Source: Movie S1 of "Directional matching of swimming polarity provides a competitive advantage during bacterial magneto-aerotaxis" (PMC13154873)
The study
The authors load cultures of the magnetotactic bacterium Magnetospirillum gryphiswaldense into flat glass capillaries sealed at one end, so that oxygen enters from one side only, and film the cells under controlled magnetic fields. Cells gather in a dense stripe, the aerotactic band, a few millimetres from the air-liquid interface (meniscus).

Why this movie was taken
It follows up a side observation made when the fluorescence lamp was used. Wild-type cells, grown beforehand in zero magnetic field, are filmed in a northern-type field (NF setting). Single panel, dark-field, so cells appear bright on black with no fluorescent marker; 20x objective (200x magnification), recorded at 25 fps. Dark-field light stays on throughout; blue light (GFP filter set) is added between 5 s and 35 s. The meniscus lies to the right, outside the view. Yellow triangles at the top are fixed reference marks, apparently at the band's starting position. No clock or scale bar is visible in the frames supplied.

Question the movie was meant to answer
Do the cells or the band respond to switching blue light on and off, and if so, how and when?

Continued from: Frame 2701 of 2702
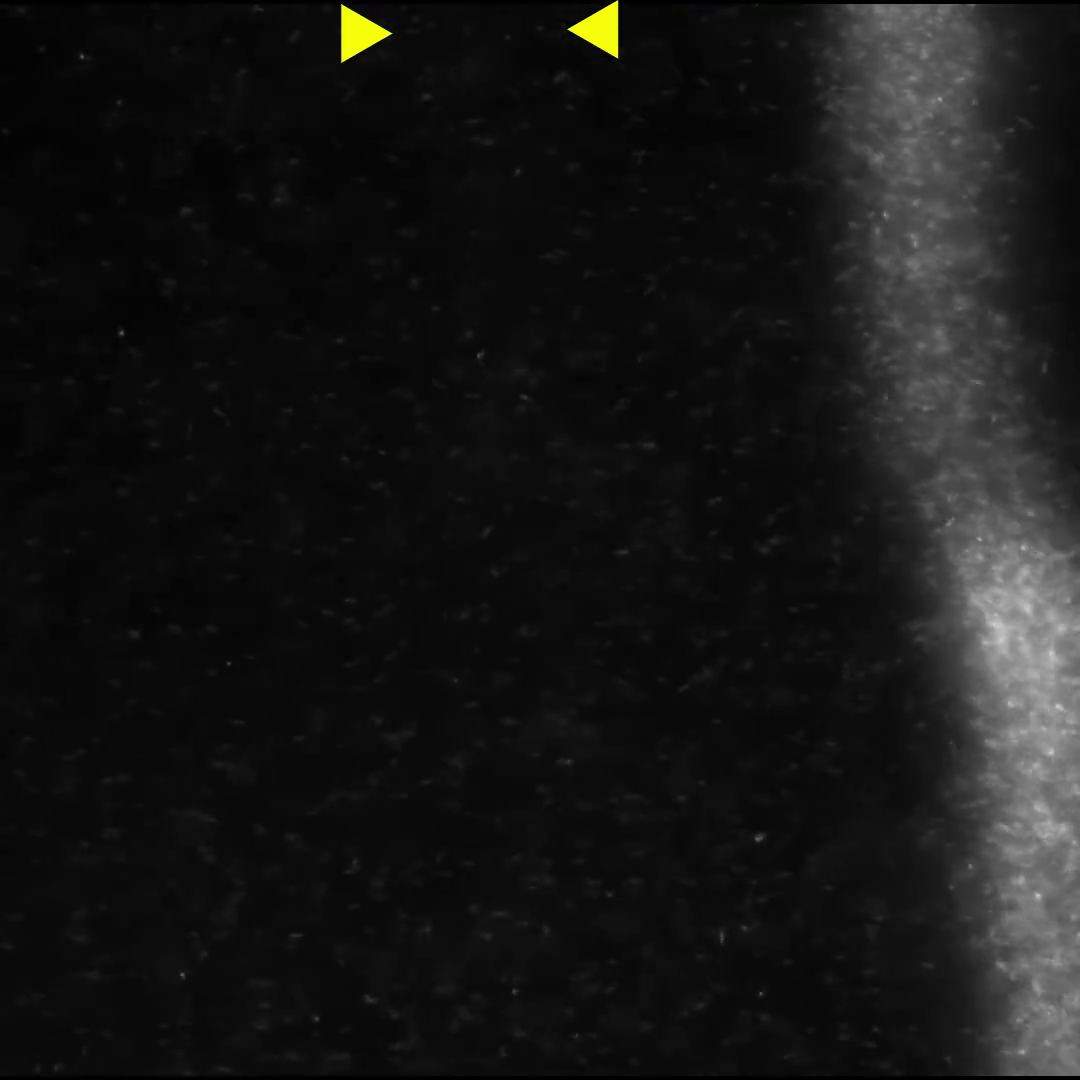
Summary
*Magnetospirillum gryphiswaldense* cells gather where oxygen suits them, between supply from the meniscus and their own respiration. Other work shows that magnetosomes align them and that Che signalling controls aerotaxis (PMC12442639). Times use 30 frames per second, at which the on-screen label matches the stated switching times.

Before blue light the band was compact, with dense patches already sliding along it (frames 1 to 156). About half a second after switch-on near 5 s, cells surged toward the meniscus. The crowd first widened and dimmed, then its rear caught up and it travelled as a narrowing sheet (frames 277 to 457, about 9 to 15 s). The drift slowed steadily until the band left view at about 28 s. Scattered cells stayed behind, still swimming, mainly toward the meniscus.

After switch-off at 35 s, a margin reappeared at about 41 s and crept inward at under half a cell length per second (frame 1747, about 58 s). By 90 s both edges were visible near the upper end and the band was compact again, but still more than two band widths from its start (frame 2701). Probably light shifted the cells' preferred oxygen level, the oxygen gradient, or both.

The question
The movie answers this partly. Switching blue light on clearly moves the band toward the meniscus: the oxygen-side edge leads within about half a second, the oxygen-poor edge follows within about a second, and the whole band is displaced by frames 229 to 457. No reversal appeared while any of it remained visible under light; from 28 to 35 s it was hidden.

Switching off is followed by a return (frames 1399 to 2701), slow and incomplete by 55 s. Its onset, the band's furthest position and the fraction recovered are unknown because the band was out of view.

Companion movies of the study support a light effect. Magnetosome-free ΔmamAB cells make the same shift under blue light, turn back within about three seconds of switch-off and recover about two fifths of the distance in some 19 s. Green light causes no clear shift while on. Under continuous blue light a wild-type band moves one way for roughly four minutes, then drifts slightly back and loosens. So magnetosomes and magnetic polarity are not required, but without single-cell tracks or oxygen measurements the mechanism stays open.

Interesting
1. Departure is fast but return is slow. One candidate is the FAD-binding receptor complex CetBA2, which in other work drives cells away from oxygen, absorbs near 450 nm, and when deleted leaves the band closer to the meniscus (PMC12442639); blue light might disable it. The genome also encodes BLUF-type photoreceptors (PMC6532209), and effects on respiration remain possible. I am confident of the asymmetry but unsure of its cause. Oxygen microsensors, repeated light doses and *cetBA2*, *che* or photoreceptor mutants would help separate these.

2. The scattered cells form no second band, yet those that move head mostly toward the meniscus, at about three or four cell lengths per second, before, during and after blue light. They are probably cells below the preferred oxygen level climbing toward the band, resupplied from deeper in the capillary. The direction is a population average and fast cells may be missed. Faster tracking, with the field reversed or absent, would test this.

3. Dense patches slide along the band at about two to three cell lengths per second, both before the light and after it (frames 1 to 156 and 1747 to 2701), so light does not cause them. Late in the movie a bend travels with one patch. Cells in focus inside the band do not move with the patches and on average shift slightly the other way, which argues against simple flow and for a density wave, perhaps linked to local oxygen drawdown. The movement is clear; the cause is a guess. Tracer beads at several depths would test for circulation, and oxygen imaging would reveal drawdown.

